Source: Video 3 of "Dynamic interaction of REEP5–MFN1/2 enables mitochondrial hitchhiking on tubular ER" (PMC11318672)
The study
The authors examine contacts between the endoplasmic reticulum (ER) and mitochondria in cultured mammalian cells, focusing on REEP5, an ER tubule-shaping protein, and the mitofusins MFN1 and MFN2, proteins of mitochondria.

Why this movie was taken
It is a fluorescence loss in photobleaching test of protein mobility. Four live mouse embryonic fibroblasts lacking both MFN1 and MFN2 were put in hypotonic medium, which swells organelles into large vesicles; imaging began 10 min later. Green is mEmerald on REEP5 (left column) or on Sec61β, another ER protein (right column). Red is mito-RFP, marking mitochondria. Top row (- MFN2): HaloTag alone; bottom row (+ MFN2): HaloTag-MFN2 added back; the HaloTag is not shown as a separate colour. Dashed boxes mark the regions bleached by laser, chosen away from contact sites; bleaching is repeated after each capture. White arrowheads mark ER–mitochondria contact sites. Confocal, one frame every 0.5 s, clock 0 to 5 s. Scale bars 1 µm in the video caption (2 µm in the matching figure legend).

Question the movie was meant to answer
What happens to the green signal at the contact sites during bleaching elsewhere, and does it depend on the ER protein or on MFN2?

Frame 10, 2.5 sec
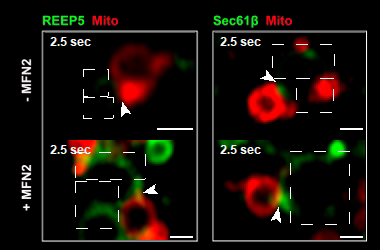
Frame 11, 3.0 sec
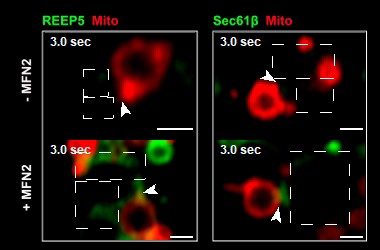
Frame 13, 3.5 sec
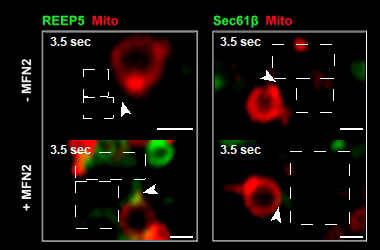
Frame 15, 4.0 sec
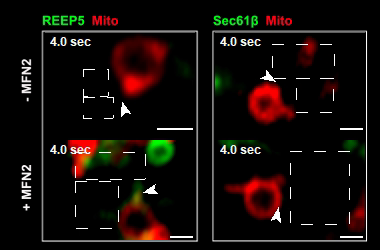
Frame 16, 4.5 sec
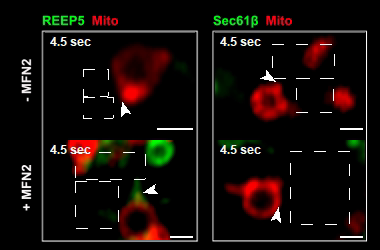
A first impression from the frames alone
The slow REEP5 pool is confined to the mitochondrial base and still leaks. Frames: after bleaching starts, REEP5 touching the mitochondrion fades gradually to about half, while the strand just above falls below a tenth and other unboxed ER beside the same mitochondrion nearly empties. The other three marked contacts go dark. Inference: MFN2, directly or through a partner, probably slows REEP5 by reversible binding in a very small zone, rather than fixing it or acting on all ER near the mitochondrion. A narrow neck in the ER, weak bleaching in the upper box or resupply could look similar.

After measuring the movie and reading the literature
REEP5 lingers at one MFN2 contact site
In the one filmed cell with REEP5 and MFN2, green at the mitochondrial contact outlasts the bleaching while the three other contacts go dark, but that contact lies about twice as far from its bleach box, and simple diffusion fits the fading as well as a model with binding.

The tests that would decide the mechanism, a binding-deficient mutant or a second ER marker at the same contact, are not available. The test that could be run came out against needing binding: a trap at the apex did not improve the fit, although the same method found simulated traps in 10 of 10 runs at each of three strengths and raised no false alarm in 10.

The experiment asks whether MFN2 slows REEP5, an ER tubule protein, where ER meets mitochondrion. Green elsewhere is bleached repeatedly, so molecules free to leave the contact should be lost.

The core sight is real but single. In 1 of 1 REEP5 +MFN2 contact, 42-58% of the green remains after six bleach rounds; in the other 3 of 3 almost nothing remains within 0-1.5 s of the first bleached frame. Red bleed-through does not explain the apex.

Three details fail or stay open. The strand falls below a tenth only inside the box; outside it keeps 0.14-0.45. A continuing leak is unresolved: the base regains its initial level at 3.5 s and the slope is not distinguishable from zero. Confinement is unresolved: the most retained point wanders between frames, and another green patch on this mitochondrion persists, although saturated red makes it uncertain.

The panels differ in geometry. This contact sits 18-24 px from its box, the Sec61b contacts about 9-10 px, and the REEP5 -MFN2 boxes cover most of the vesicle. Diffusion time grows with distance squared. With limited bleach spill-over, the fitted mobility is near that estimated from Sec61b. Unboxed ER nearer the lower box also empties more fully.

Several results cut the other way. The diffusion fits are poor and miss the 3.5 s rebound. The retained fraction lies at or above the upper end of what Sec61b mobility predicts (0.04-0.44), so REEP5 may be moderately slower. Weak binding or another trap position was not tested. The authors report six cells per group, which this movie cannot overrule.

The paper reports the retention, its MFN2 dependence and the Sec61b control in text, Fig. 2B and this video, without curves, which a reviewer had requested. It argues separately for a catch-release cycle. Brief residence at contact subdomains has been measured directly for VAPB. What remains new is a caution about one contact: distance to the bleach box was not matched, so this movie alone does not show reversible binding in a small zone.

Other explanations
1. MFN2-dependent retention, the authors' reading, about 30% as main cause here (of which reversible binding in a very small zone 15%). For: 1 of 1 against 0 of 3; authors report six cells per group and Co-IP and recruitment evidence; retention somewhat above the Sec61b prediction. Against: the trap fit adds nothing though it can find simulated traps; the panels are not matched in geometry; ongoing leak not resolved.
2. Weak bleaching or resupply via the upper box, about 10% alone. For: the upper box keeps 14-30%, the lower box under 1%. Against: the strand inside the box goes to 0.
3. ER stub pinched off or held by a narrow neck, about 5%. For: plateau-like base and fading of the arc to the lower ER. Against: the strand stays visible; continuity was not tested.
4. Focus or movement alone, about 5%. For: drift and the 3.5 s rebound. Against: survival in all six post-bleach frames.
5. Red bleed-through at the apex: rejected. Green 61 at red 109, against 0.4-0.6 at red 125-145 in the other panels.

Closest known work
Nearest opened: PMC11318672 (source): same cell and retention; no kinetics or spatial profile.
PMC10830423 (opened): VAPB enters and leaves ER-mitochondria contacts within seconds, median dwell 556 ms, with a central low-diffusion subdomain. Same idea of brief residence in a small zone; different protein, measured by single-molecule tracking.
Not opened, search result only: PMC10373298 (Rtn4 oligomers) and PMC7835363 (REEP homodimers), background. King et al. 2020 and the reticulon/DP1 mobility work were searched for but not found.
Left as new: only the geometry caution and the failed trap fit for one contact.

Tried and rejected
Fixed windows: drift makes a fixed base window rise spuriously (ratios 1.3-3.3); replaced by tracked and edge-anchored windows. Template match is only 0.69-0.78 at 2.5-3.5 s. The first trap fit did not converge, giving a worse fit than the simpler model nested in it; discarded and redone. My earlier argument that the gradient is too steep for diffusion compared one frame with an idealised profile by eye; withdrawn. The 1D model ignores the second arc and side branches. Bar length is stated as 1 or 2 um, so D is given in bar lengths. Missing and not runnable here: binding-deficient REEP5 or MFN2 under FLIP, and Sec61b and REEP5 at the same contact.

